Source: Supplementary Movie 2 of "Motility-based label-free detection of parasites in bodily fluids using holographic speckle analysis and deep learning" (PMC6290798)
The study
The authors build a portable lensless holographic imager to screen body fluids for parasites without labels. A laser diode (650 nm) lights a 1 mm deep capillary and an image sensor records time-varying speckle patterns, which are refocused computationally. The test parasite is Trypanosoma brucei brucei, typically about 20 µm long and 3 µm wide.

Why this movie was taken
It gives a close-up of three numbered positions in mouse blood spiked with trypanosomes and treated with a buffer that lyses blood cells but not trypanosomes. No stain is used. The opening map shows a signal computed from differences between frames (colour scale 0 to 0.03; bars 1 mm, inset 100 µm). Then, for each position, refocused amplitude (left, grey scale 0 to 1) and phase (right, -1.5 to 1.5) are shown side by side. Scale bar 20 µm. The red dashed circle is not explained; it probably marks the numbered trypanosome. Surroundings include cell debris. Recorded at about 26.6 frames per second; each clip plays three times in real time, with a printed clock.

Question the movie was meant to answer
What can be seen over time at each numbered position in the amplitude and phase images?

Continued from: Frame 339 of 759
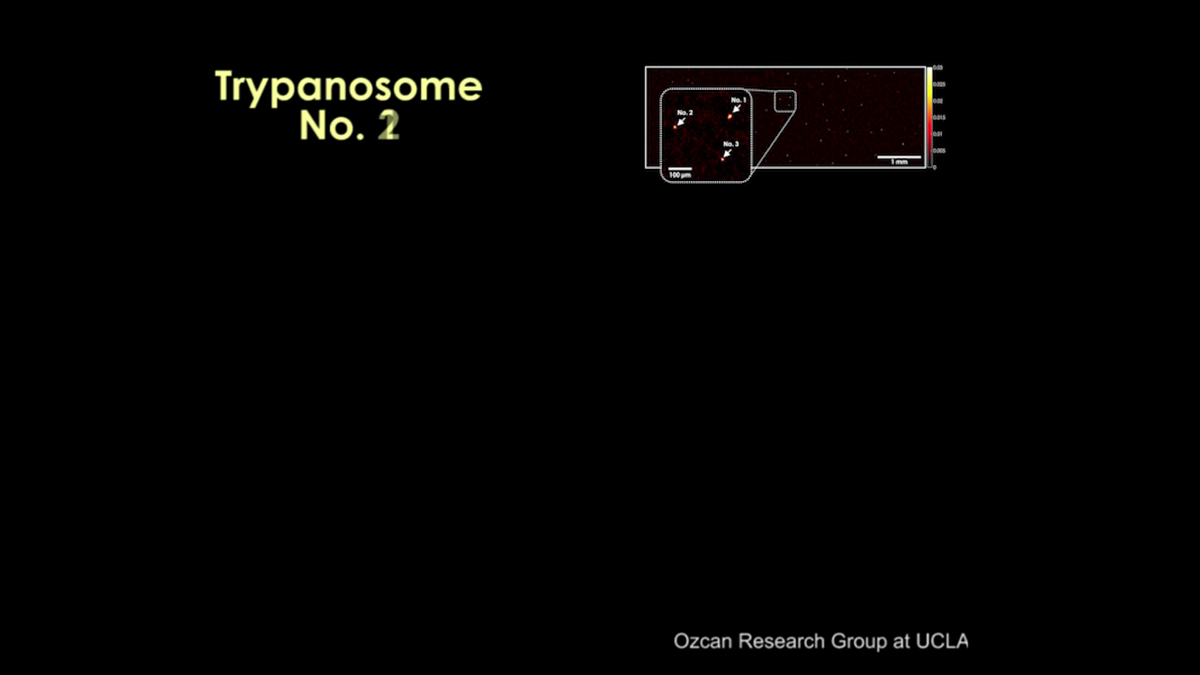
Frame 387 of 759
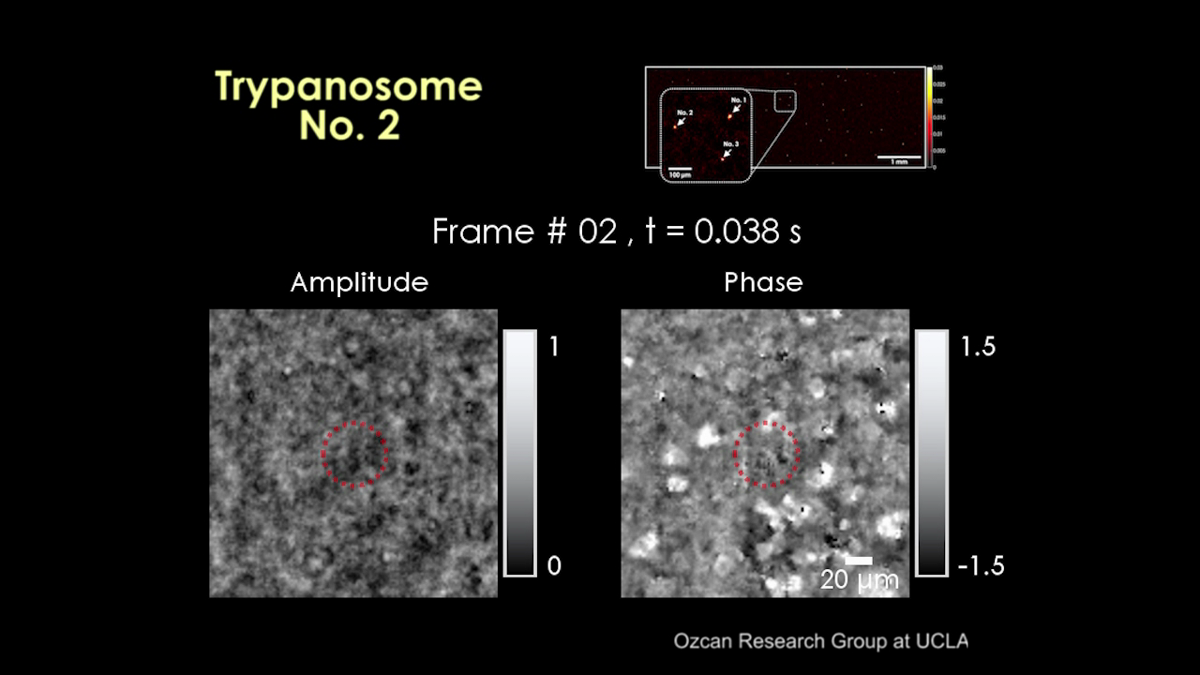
Parasite No. 2 comes into view at 0.038 s, but no slender body or flagellum can be traced, and one instant cannot show a beat. Inside the circle, phase holds a finely grained, partly darker patch roughly 15–20 µm across, unlike No. 1's faintly raised patch. A trypanosome's cytoplasm should delay light, so the darker grain is probably not a direct outline of the body. It could come from interference between light from a tilted or curled cell and light from debris at other depths. Amplitude again shows only mottling.

The neighbouring material delays light much more strongly. Many bodies about 8–20 µm wide surround the circle, larger than a mouse red cell at about 5.5 µm (PMC10891711), so they are probably clumped membranes or incompletely lysed cells, perhaps white-cell remnants. The map marks no comparable activity in them. Strong phase contrast therefore does not identify a live parasite here; the test is whether the grain inside the circle keeps changing while these bodies hold still.

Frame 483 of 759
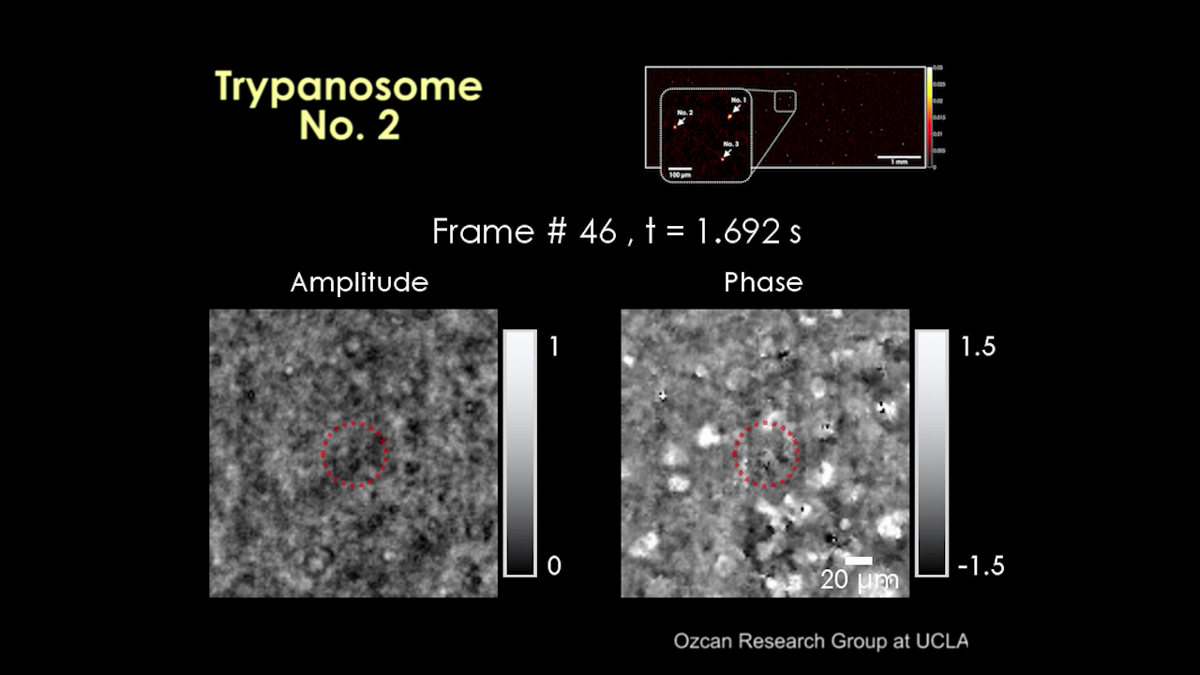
Parasite No. 2 probably keeps working its body without leaving its spot. Inside the circle, the fine phase grain changes within roughly 20–25 µm, and amplitude flickers at the centre over about 8 by 10 µm, faint by eye but among the strongest changes in that panel. The large neighbouring bodies shift less than about 0.5 µm through the clip and into its replay. This meets the test set earlier, as No. 1 also did, though no whole body or flagellum can be traced. Black flecks flicker inside some bright neighbours, probably from phase wrapping rather than movement.

Brownian motion should turn a passive, trypanosome-sized body end over end only about 1° in a third of a second (my estimate). In that time the central amplitude pattern loses about two-thirds of its likeness to itself; flickering debris patches lose only about a third. Flagellar bending could do this. In other work, trypanosomes tumble when the beat loses its regular tip-to-base waves (PMC3499580), which could explain activity without travel here; tethering could too.

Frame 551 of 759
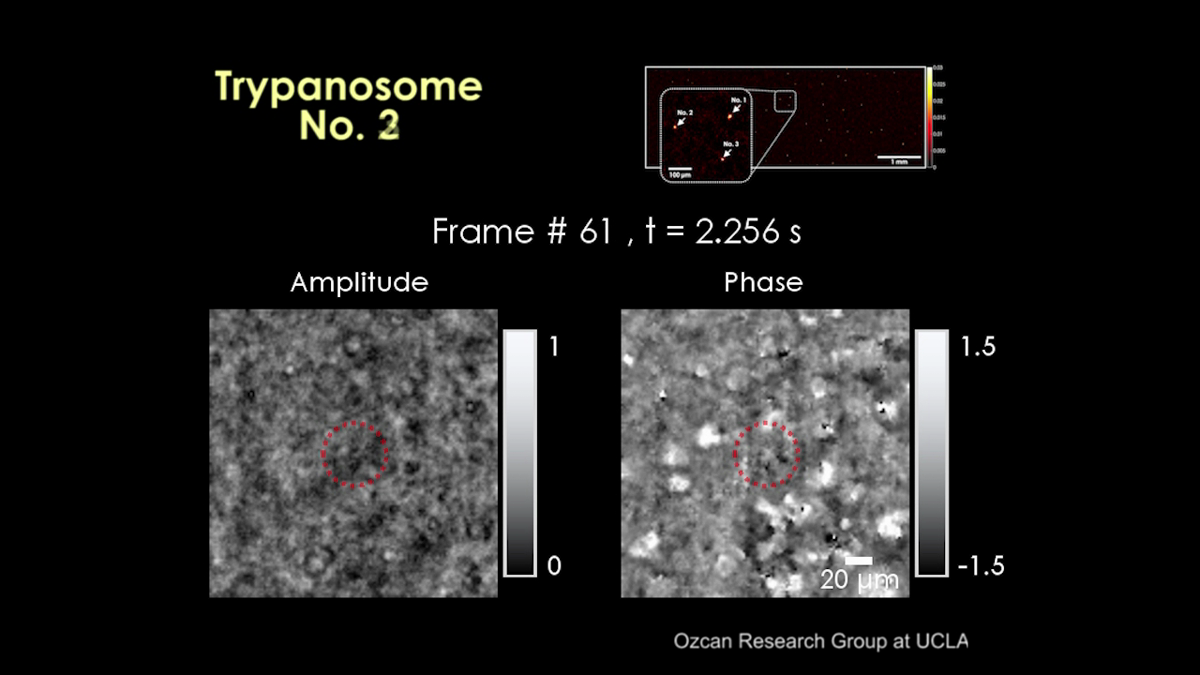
Parasite No. 2 probably remains active on the spot to the end of the clip, but this replay covers the same 2.256 s and is not independent evidence. The phase grain and the small central amplitude patch keep changing with no lasting shift, while the large neighbouring bodies hold still. The active patch moved about 3 µm sideways between the early and late parts of the clip, roughly 2 µm per second at most. Its flagellum would be spending its ATP mainly on twisting or rocking the body, although movement along the viewing axis could be missed.

My earlier Brownian estimate excluded only a passive body of trypanosome size; loose micrometre-scale fragments could also rearrange fine grain, and flecks flicker in some neighbours as strongly in phase. Amplitude is therefore the more selective sign here: little else in the field changes as much, and the strongest debris patches change more slowly. Together with the compact map peak, it favours a beating cell. The title is already changing to No. 3.

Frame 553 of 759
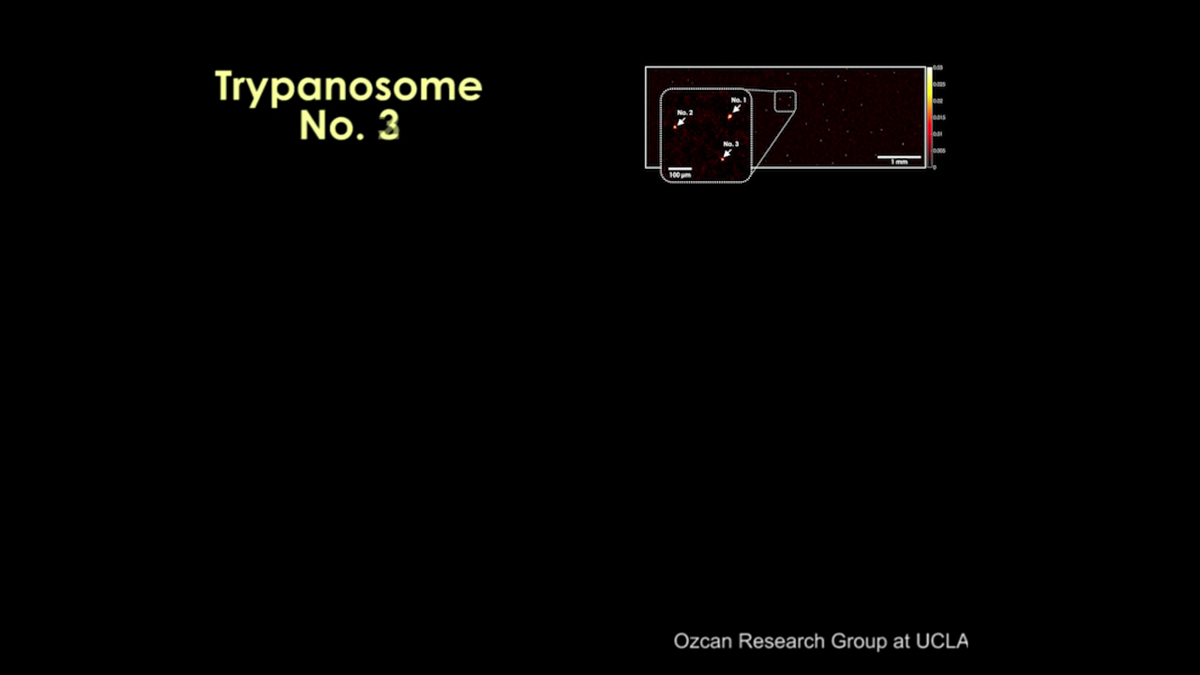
No parasite is on view: No. 2's clips have been removed and No. 3's have not yet appeared, so this gap says nothing about whether either cell is still beating. Nos. 1 and 2 leave similar evidence: quick local changes in phase and, more faintly, amplitude at the circle's centre while large neighbours held still. No. 1's phase change was more clearly elongated; neither cell gave a complete outline or a flagellar wave.

All three positions depend on the parasites outlasting the blood cells. The buffer's recipe is not given. In other work, ammonium chloride buffers swell and burst red cells using their fast chloride–bicarbonate exchange, and a trypanosome would probably be spared because it lacks that route at comparable strength; its microtubule-reinforced cortex may also help. A spared cell need not swim normally, however, so a buffer effect on the beat could also contribute to the lack of travel. If No. 3 also stays on the spot, a shared cause such as fluid or buffer becomes more plausible than chance tethering.

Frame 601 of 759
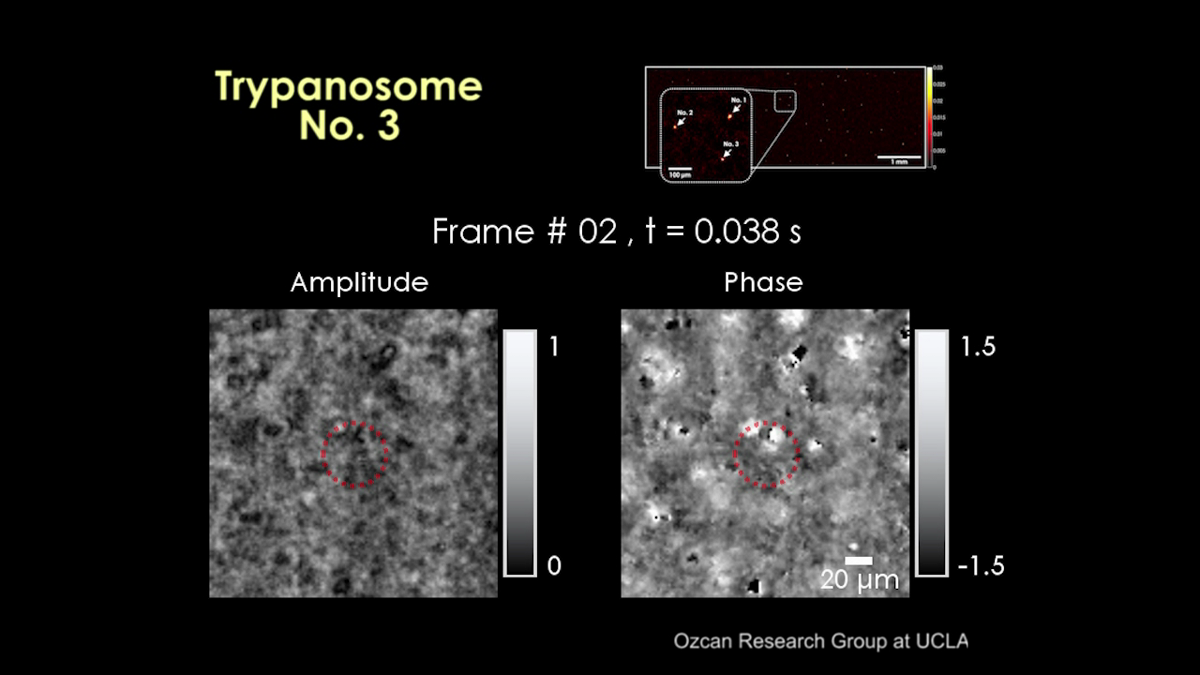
Parasite No. 3 comes into view at 0.038 s, but again no slender body or flagellum can be traced, and one instant cannot show a beat. The lower and central part of the circle holds finely grained, slightly darker phase, more like No. 2's patch than No. 1's faint raised one. If this grain comes from the cell, a tilted or curled body is probably mixing its light with light from debris. Amplitude shows only mottling.

Unlike at the other positions, compact bodies about 10 µm wide that strongly delay light lie inside and across the upper rim of the circle. They look like the debris elsewhere in this field, so they are probably membrane clumps or cell remnants rather than the parasite. Their closeness offers a test: a flagellum pushing on or tethered to them should make them rock, whereas grain that changes while they hold still would suggest a cell moving free of them, perhaps at another depth.

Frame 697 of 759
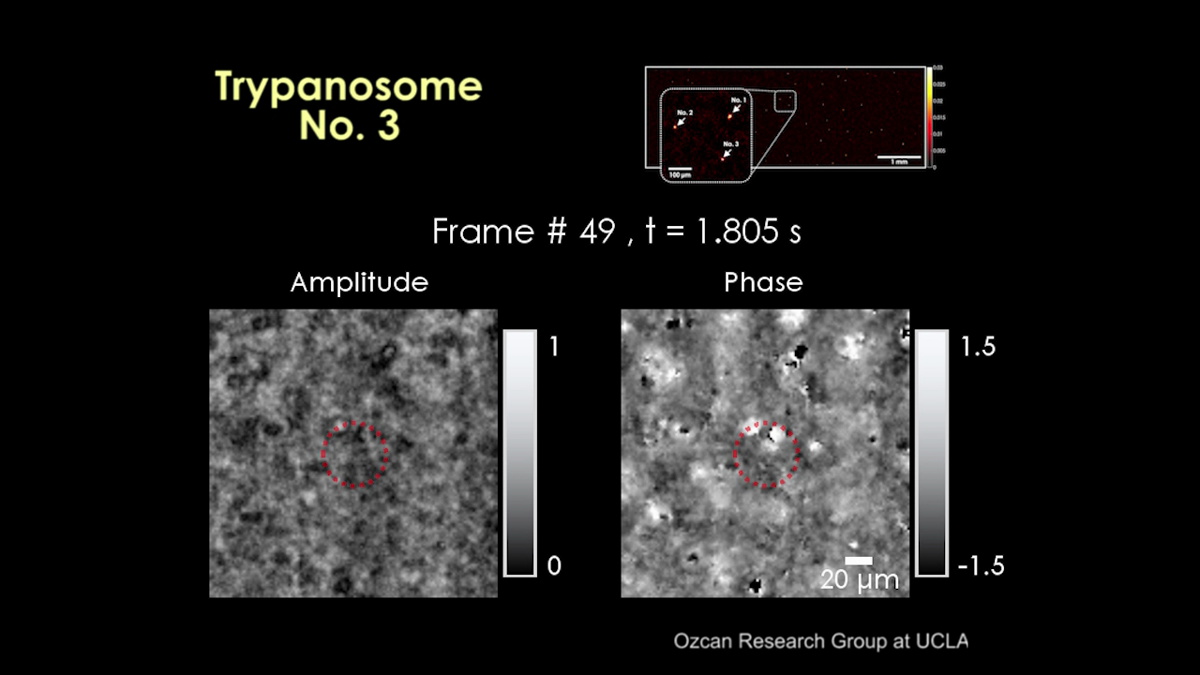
Parasite No. 3 probably also works on the spot. Its clearest sign is in amplitude, where a patch of about 7 by 10 µm at the circle's centre keeps changing and is almost wholly replaced within about 0.4 s; phase there changes only modestly. The patch shifts about 2 µm through the roughly 2 s clip and into its replay. No bending body or flagellum can be traced.

The compact bodies in the upper circle shift less than 0.5 µm. Only dark flecks at the edge of one come and go, probably phase-wrapping errors. A flagellum tethered to or pushing freely suspended debris should shift it, so these bodies are probably stuck to the wall or lie at another depth, and they give no sign of holding the cell.

All three positions now lack visible travel. Thin fluid may be enough to explain this: in other work, only about a third of bloodstream forms swam persistently in serum, against nearly 90% in whole blood (PMC3499580). A buffer effect remains possible, and so does selection, because summed frame differences favour cells that wriggle in place.

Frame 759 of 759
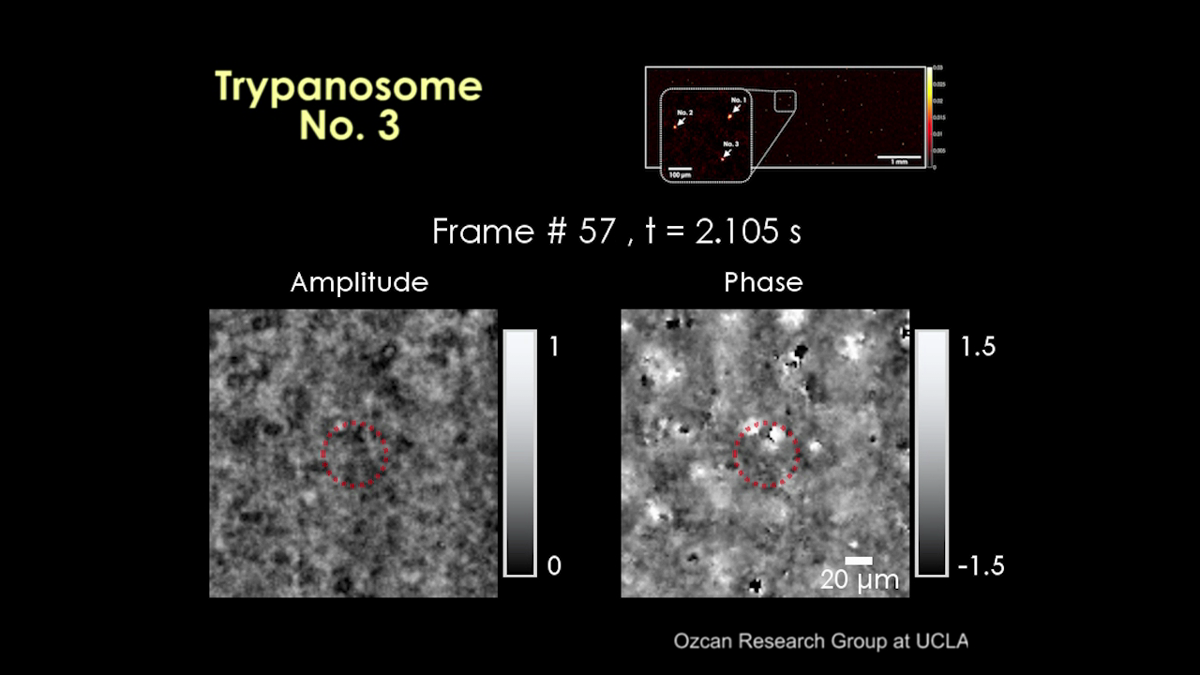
Parasite No. 3 probably keeps wriggling on the spot, but this final replay repeats the same roughly 2.2 s and adds no independent evidence. The small central amplitude patch flickers again, with slight changes in the phase grain and no lasting shift. The compact bodies in the upper circle hold still. The changing dark flecks at the edge of one may be more than noise: its phase lies near the wrapping limit, so a small change in light from a nearby moving cell could tip it over. That is a guess, as flecks flicker elsewhere too.

Across all three positions, the clips fit cells that spend their flagellar work on twisting or rocking rather than travel. Each has a small patch at the circle's centre where amplitude changes faster than in flickering debris; No. 1 adds an elongated phase change, but none shows a complete body, flagellum or wave. In the study's cerebrospinal-fluid clips, where little debris is visible, slender bodies can be seen bending and mostly stay within several micrometres. This suggests that debris hides the bodies here and that lysis need not cause the missing travel. Its cause, whether thin fluid, tethering, buffer or selection, stays open.

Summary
*Trypanosoma brucei brucei* drives itself with one flagellum attached along its body; in other work, dynein-powered waves run mainly from tip to base, bending and twisting the cell. In lysed blood, debris can only drift or jiggle, so sustained, quick local motion points to a live parasite. The opening map (frames 1–75) reports such motion: scattered compact peaks, with Nos. 1–3 roughly 190–250 µm apart.

Each close-up replays about 2.2 s. No. 1 (0–2.256 s, frames 175–337) held a faint raised phase patch in which an elongated disturbance, within about 12 by 15 µm, kept changing shape. No. 2 (0–2.256 s, frames 387–551) showed changing phase grain within roughly 20–25 µm. No. 3 (0–2.218 s, frames 601–759) changed only modestly in phase beside unmoving compact bodies. In all three, amplitude flickered weakly over about 5–10 µm at the circle's centre.

No active patch shifted by more than about 4 µm, while large neighbours moved less than 0.5 µm. The cells probably twisted or rocked in place, but no complete body, flagellum or wave could be traced.

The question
The movie answers this partly. By eye, amplitude shows only mottling. Against that steady background, however, a small central patch in each clip changes more than about 99.8% of the surrounding field, and its pattern is mostly replaced within 0.3–0.4 s, faster than flickering debris. In phase, No. 1 shows a faint raised patch with an elongated, shape-changing disturbance (frames 175, 271, 337), No. 2 finely grained, partly darker texture that changes locally (387, 483, 551), and No. 3 weaker changes in similar texture below compact, still bodies (601, 697, 759). Phase changes are larger, but many debris flecks flicker as strongly in phase, so amplitude is the more selective of the two. Neither identifies a trypanosome by eye; the map (frame 1) picks out the same three places. Beat frequency, wave direction and swimming path cannot be read.

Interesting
First, none of the three active patches travels far in about 2 s. Thin fluid could be enough: in other work only about a third of bloodstream forms swim persistently in serum (PMC3499580). Trypanosomes in the study's cerebrospinal-fluid clips also bend visibly and mostly stay near one spot, which weakens a need for a buffer effect. Tethering or selection by a method that rewards wriggling in place remain possible. Confidence is moderate for no large sideways travel, low for cause. Track many cells in three dimensions, with and without the buffer and in thickened medium.

Second, No. 1 has the largest map peak and the clearest elongated phase change, yet its amplitude flicker is no stronger than that of Nos. 2 and 3. Peak strength may depend on depth, orientation or a dividing pair as well as beating. Confidence is low. Pair the map with high-speed microscopy of the same cells, and compare immobilised controls.

Third, bodies about 8–20 µm wide remain still near Nos. 2 and 3. They may be membrane clumps or white-cell remnants resting on the wall; immobile parasites could also go undetected among the debris. Confidence is low. Stain for DNA and membranes, locate their depth, and spike in killed trypanosomes.

